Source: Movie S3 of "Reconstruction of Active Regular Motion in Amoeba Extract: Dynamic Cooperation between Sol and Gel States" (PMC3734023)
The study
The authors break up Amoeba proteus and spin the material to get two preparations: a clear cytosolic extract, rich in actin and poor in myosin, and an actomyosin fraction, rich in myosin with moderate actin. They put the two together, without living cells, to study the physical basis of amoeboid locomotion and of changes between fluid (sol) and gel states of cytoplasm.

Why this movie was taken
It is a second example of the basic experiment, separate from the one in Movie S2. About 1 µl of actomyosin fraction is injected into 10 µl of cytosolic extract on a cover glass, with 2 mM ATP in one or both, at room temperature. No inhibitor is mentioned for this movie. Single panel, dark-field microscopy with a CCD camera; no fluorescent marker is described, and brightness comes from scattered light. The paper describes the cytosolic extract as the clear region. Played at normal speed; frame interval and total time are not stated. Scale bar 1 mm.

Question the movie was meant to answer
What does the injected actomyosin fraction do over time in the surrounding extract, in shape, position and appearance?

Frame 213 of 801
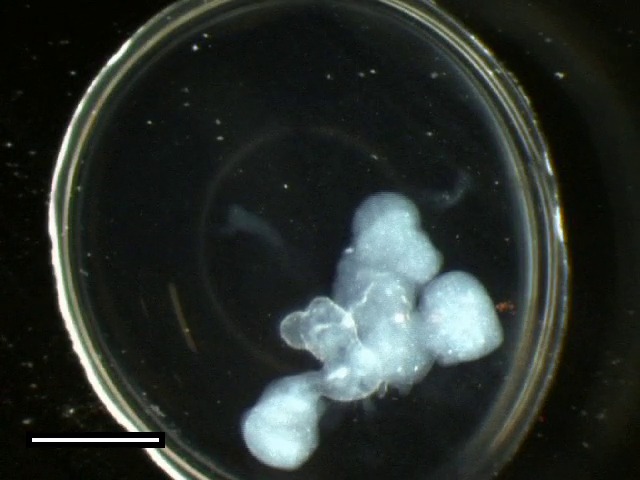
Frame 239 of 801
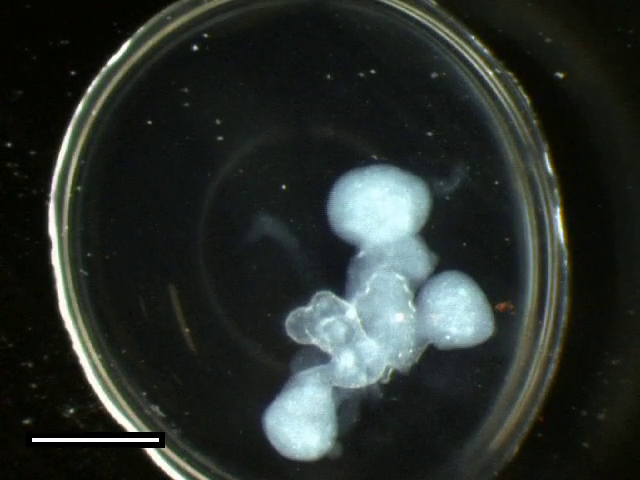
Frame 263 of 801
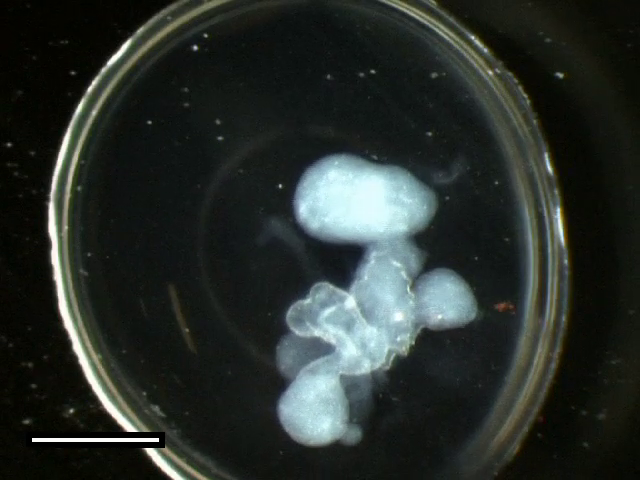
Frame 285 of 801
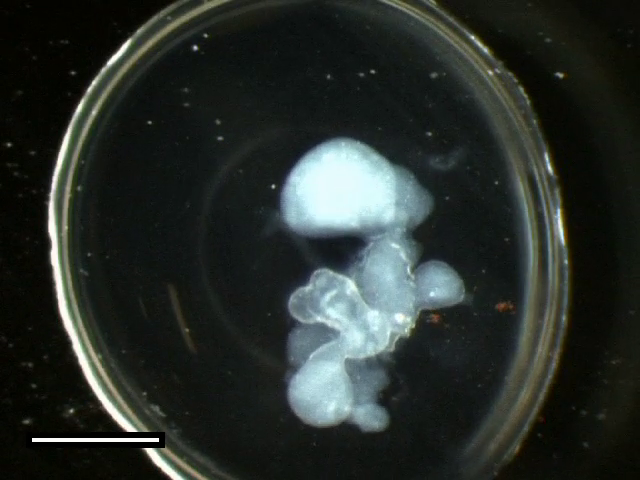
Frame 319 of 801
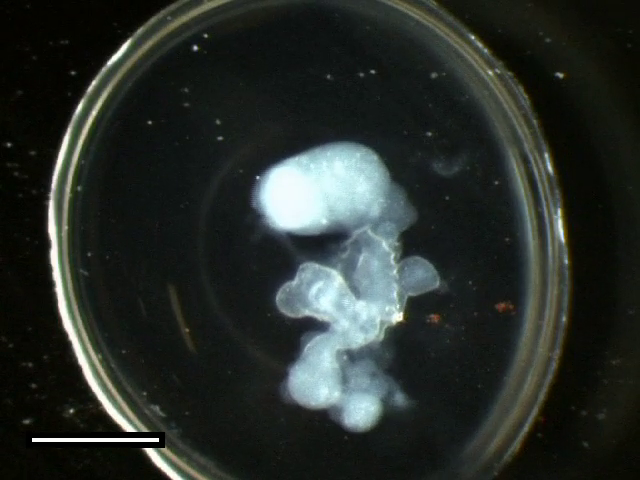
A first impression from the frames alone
A filled lobe drains backward into the assembly. Seen: the outer bulge inflates until about frame 213, then shrinks and dims. My notes record granules moving back toward its base, some faster than its far rim retreats, while the cap swells and no comparable new outlet opens on the bulge. Inference: compartments stay hydraulically connected, and an earlier outflow reverses when another outlet offers less resistance. This is more than forward-only streaming, and it resembles retraction of a losing pseudopod without membrane or signalling. Limit: sol was not traced all the way from bulge to cap.

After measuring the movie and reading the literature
A filled amoeba-extract lobe empties backward through its entrance
In one membrane-free mix of amoeba extracts, one lobe that had just filled reversed its flow within about a second and emptied back through its own base while a neighbouring lobe swelled, rather as a retracting pseudopod does in a living amoeba.

The cause could not be tested: no lobe was punctured or blocked, pressure was not measured, and no granule was followed all the way into the swelling cap. What follows rests on 1 clear event in 1 preparation; the one comparable movie, S2, shows none.

When actomyosin from Amoeba proteus is injected into cytosolic extract, it forms a body with a contractile surface that ruptures and pushes out new lobes. The authors describe a forward cycle of filling, contracting, resting and bursting onward. The question was whether one lobe instead empties backward.

It does. The right-hand bulge fills until frames 205-209, then by frame 285 loses 72-77% of its area and 81% of its summed brightness. It dims as it shrinks, so material leaves. Flow at its base is outward during filling, stops near frames 199-209, and turns inward from 211, reaching a median of 2.75 px per frame at 223-233. Granule tracks show the turn: some move out, pause and return, speeding up from about 1 to 4.5 px per frame near the base, entering the source lobe and bending towards the cap. Tracks entered the source in 0 of 81 cases during filling, 8 of 44 at the turn and 9 of 116 during draining, though these follow only a few distinct granules and a shuffled control kept up to 8 of 90 seeds. A tuft and haze outside the rim are too weak to explain the loss.

A brightness ledger largely links bulge to cap. From frame 211 to 281 the bulge loses 887 units, the bottom lobe 642 and the source 159; the cap gains 1487. The other two cannot supply that gain alone. The total falls 3.8%, the cap partly saturates, and scatter is an imperfect measure of mass, so the destination is inferred.

Why flow reverses is open. A fresh bud on the upper lobe opens about when the bulge stops filling, fitting an easier outlet. Against this, the cap was already growing fast while the bulge still filled, and a new lobe's surface begins to contract after filling in the authors' own account, which could expel the contents unaided. A second case late in the movie is only possible.

The paper prints the full and the shrunken bulge in Fig S2; the text and figures examined do not mention the reversal. Fig 3 was not opened. Bleb retraction and volume exchange are known in cells. What is new is one such reversal in a membrane-free extract. Puncturing one of two connected lobes would test the cause.

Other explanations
1. Uniform compaction of a gel bulge (the paper's stage 2, contraction without elution): against it, speed rises towards the base, granules cross, and the bulge dims. About 3% as main cause; surface contraction may still power the outflow.
2. Leak at the far rim or a new outlet: a tuft and haze exist but are weak and do not grow with the loss. About 2%.
3. Flattening or drift of the whole assembly: it does shift upward, but source speckles have vx near 0 while bulge speckles move at -0.5 to -0.9 px/frame; flattening should not remove scatter. About 2%.
4. Backflow driven only by the bulge's own maturing cortex, independent of the cap: not excluded, about 40% as sole trigger.
5. Overlap hiding an outlet beneath the source: not excluded in single-plane dark field; it would change the onward path, not the reversal.

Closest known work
Nearest opened: PMC3734023, same system and same movie. It has contraction-driven effusion, hydrostatic pressure and tail-retraction flow in a chamber. Left as new: a filled lobe reversing through its own entry hole (1 event), with tracks and a brightness ledger.
PMC9337749 (opened, passages): review; blebbing cells keep volume, so bleb inflation goes with rear retraction, and a re-formed cortex can retract the bleb or form another. Same kind of physics, in cells with a membrane.
PMC4632591 (abstract only): model of bleb retraction by cortex and membrane; needs a membrane.
PMC9986612 (opened, passages): pressure-driven movement in living Amoeba proteus; retraction flow not measured in the passages seen.
PMC6478327 (opened, one passage): Physarum flow driven by pressure differences from contraction; living, periodic.
A retracting pseudopod emptying into an advancing one in living amoebae is established knowledge, not checked in a primary paper here.

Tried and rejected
Raw-frame velocimetry at 4-frame spacing capped speed and was dominated by the static source surface, giving a low base flow; temporal high-pass at 2-frame spacing was used instead. A first slow tracker gave no output. The bottom-left lobe also dims as the cap grows, and its neck flow points to the source at frame 187, but it rotates and opens small outlets, so it was not counted. The late case (frames 555-681) has inward arrows at the bright lobe's base beside a filling lobe, but the lobes overlap, so it stays only possible. Rim leak, flattening and uniform compaction rejected as stated under rivals.

